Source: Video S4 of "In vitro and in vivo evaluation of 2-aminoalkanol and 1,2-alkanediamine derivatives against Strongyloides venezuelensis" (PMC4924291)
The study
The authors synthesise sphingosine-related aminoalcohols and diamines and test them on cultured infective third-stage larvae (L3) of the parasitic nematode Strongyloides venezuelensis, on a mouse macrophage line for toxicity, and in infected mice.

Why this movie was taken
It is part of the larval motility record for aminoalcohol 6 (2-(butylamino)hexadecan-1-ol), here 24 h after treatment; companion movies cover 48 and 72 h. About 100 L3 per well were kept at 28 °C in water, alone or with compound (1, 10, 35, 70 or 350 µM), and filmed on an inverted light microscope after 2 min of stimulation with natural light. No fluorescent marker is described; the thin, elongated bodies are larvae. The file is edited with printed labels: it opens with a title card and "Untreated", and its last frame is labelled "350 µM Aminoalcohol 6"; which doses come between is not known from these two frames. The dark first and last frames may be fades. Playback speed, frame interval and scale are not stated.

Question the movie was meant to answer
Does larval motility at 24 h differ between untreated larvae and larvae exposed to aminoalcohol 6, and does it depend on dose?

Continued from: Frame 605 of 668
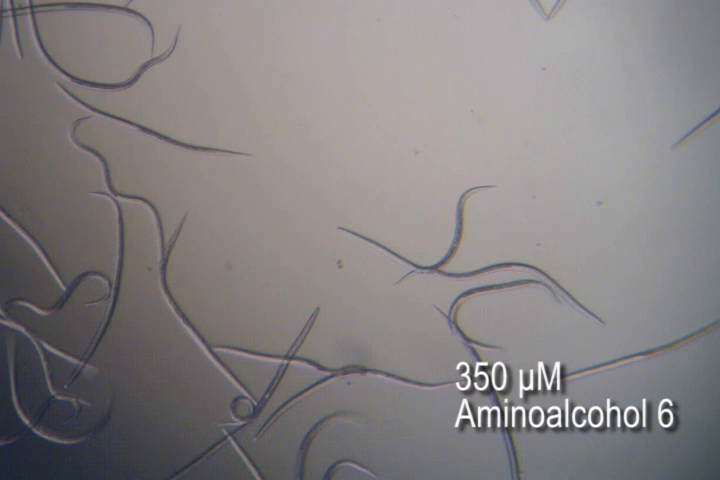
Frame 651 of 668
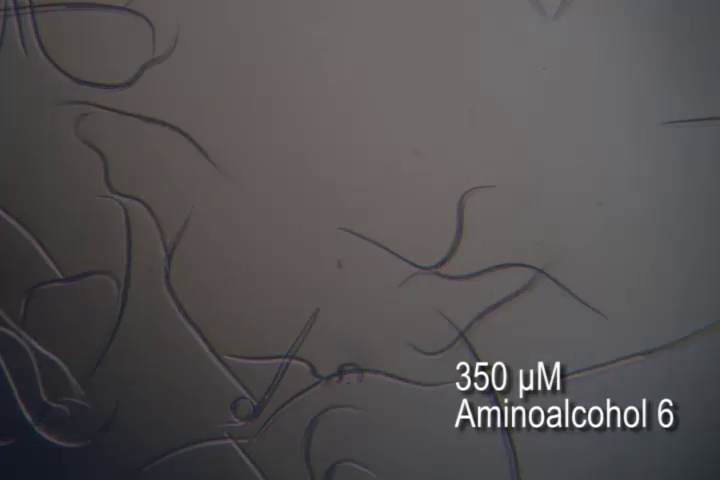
Several larvae in 350 µM aminoalcohol 6 still pass bends along the body, so motor control has survived 24 h at the highest dose in at least these animals. The once ring-shaped larva at the left keeps one end hooked while its other half reverses from an S into a double-ended C, then opens into a broad arch. That needs separately timed contraction along its length. Below it, a larva repeatedly sweeps its pale end. The upper-left shaft straightens, sags again and finally bows the opposite way within about 15 movie frames, so a slowed larva can still make a quicker stroke. The larva above the label unfolds from its hook into an S that it then largely holds.

The short-waved larva, small ring, central S-shaped pair and long body behind the label remain still; rest, paralysis and death look alike here.

As the clip fades, larvae at every dose shown include swimmers, yet this field moved far less than those at 35 and 70 µM, which resembled each other. That is a drop at the highest dose in one field per dose; replicate wells and counts would be needed to establish a dose response. Later effects at 48 or 72 h are untested here.

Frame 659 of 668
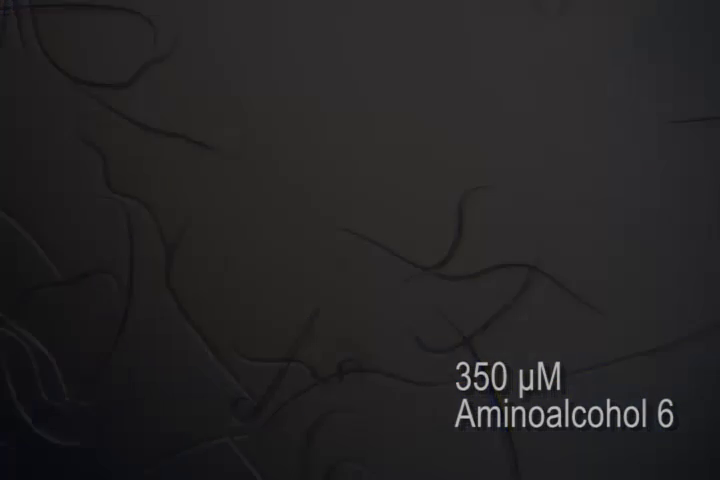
Larvae in 350 µM aminoalcohol 6 are still actively bending as the last clip fades. The upper-left shaft flattens its arch, passes through a slight wave and ends nearly straight with a faint opposite bow. Its two ends shift differently, which fits one muscle side relaxing while the other shortens, rather than drift. The larva above the label keeps its S but seems to curl its hooked end a little more, so that posture is probably held with live muscle tone.

The once ring-shaped larva pauses in its arch, and the bowed body beside it straightens slightly, perhaps passively. The short-waved larva, central S-shaped pair and long body behind the label remain fixed. Fading contrast hides the pale swinging end, so its disappearance does not mean it stopped.

This supports incomplete inhibition at most in this field; the still animals' viability remains unresolved.

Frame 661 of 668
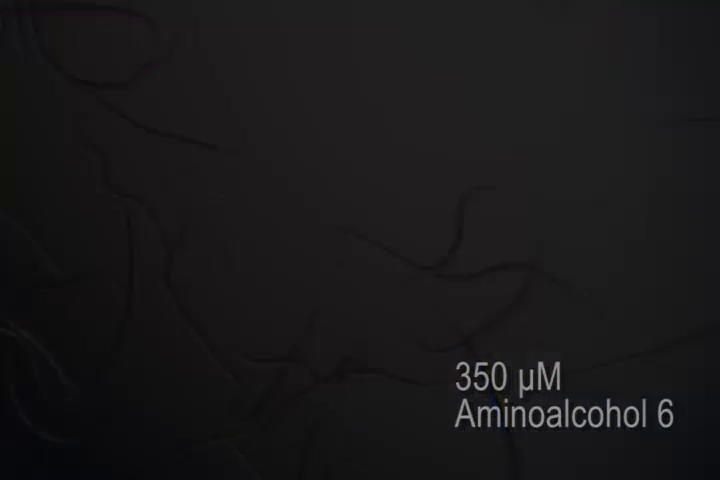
The larvae in 350 µM aminoalcohol 6 show little definite new movement as their clip fades out. The upper-left shaft may still be bending, since its slight wave smooths into a shallow, one-sided bow. That would fit a small shift in tone between opposing muscle strips, but it is close to what fading contrast could produce.

The larva above the label keeps its broad curve while its hooked end looks shallower. Either the hook is relaxing or its tip is lost in the dark, so the extra curling I suggested there is weak evidence of live tone. Part of the once ring-shaped larva's arch also disappears, which the fade alone could explain.

The short-waved larva, central S-shaped pair and long body behind the label still hold their shapes, as they did in better light, so rest, paralysis and death remain unseparated. The earlier clear bending is still the evidence that some larvae survived 24 h at this dose.

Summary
*Strongyloides venezuelensis* L3 swim by contracting lengthwise body-wall muscle on alternating sides, against a pressurised body cavity and a supple cuticle. Swimming therefore reports working nerve, muscle and energy supply, probably fuelled by stored lipid. The clips show separate populations at 24 h, not one population declining; times are frame numbers because no real time scale is given.

Untreated larvae (55–169) reversed their bends and coiled, though a few stayed still and some nearly straight ones later moved. In 80 µM edelfosine (171–269), many still passed bends along the body. In 35 µM aminoalcohol 6 (271–403), swimmers thrashed among straight or hooked larvae that barely changed. At 70 µM (405–527), rings opened and re-formed, while the central hooked larva remained mostly fixed. At 350 µM (529–661), several larvae uncoiled or reversed their curvature, mostly slowly, and others held their shapes. Fades and repeated exposures (such as 59–61 and 267–269) say nothing about physiology.

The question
The movie answers this partly. Aminoalcohol 6 did not abolish motility at 24 h at any dose shown: bending larvae appear at 35 µM (271–403), 70 µM (405–527) and 350 µM (529–659). It did go with less movement. From one camera exposure to the next, about 58% of the larval outline changed in the control, 34% in edelfosine, 30% at 35 µM, 40% at 70 µM and 9% at 350 µM. The share that stayed put was roughly 2%, 22%, 22%, 29% and 50%. Exposures repeat about equally often in all clips (24–31% of sampled steps), so differing playback is an unlikely cause, although the capture rate is not stated.

The highest dose therefore stands clearly below the others, while 35 and 70 µM do not differ in a dose-ordered way. This is one field per condition, differing in density, focus and perhaps magnification, and no 1 or 10 µM clip appears. The aminoalcohol 4 movie at 24 h reuses the same untreated and edelfosine clips, so it is not an independent control. In the companion movies of aminoalcohol 6 the same measure at 350 µM is 5% at 48 h and almost zero at 72 h, against about 63% and 38% in untreated larvae, which supports a real effect that deepens with time. Paralysis, rest and death remain unseparated.

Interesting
1. Some treated larvae stayed still while swimmers crossed them, notably the dark hooked larva at 35 µM (271–403) and the central hooked one at 70 µM (405–527). They could be paralysed, dead or deeply quiescent, and a blurred swimmer may have passed without touching. Their stillness is clear, its cause is not. Calibrated touch, washout and a viability dye would help separate these.

2. Larvae at 350 µM bent slowly (529–651): one shaft took some 50 frames to reverse its bend early on, against about ten in an untreated larva, yet later reversed within about 15. Motor drive, muscle or energy supply may be impaired without being lost. Confidence in the slowing of this field is good, in its cause low. Blinded tracking of pause length and bend rate, at a known frame rate and across replicate wells, would test this.

3. A pale body at 35 µM was sharply kinked and folded when a swimmer met it (271–347). It has probably lost turgor, as a corpse or shed cuticle; a drug cause is only a guess. Counting such bodies in all wells, with membrane-integrity dye and electron microscopy of the cuticle, could test this.

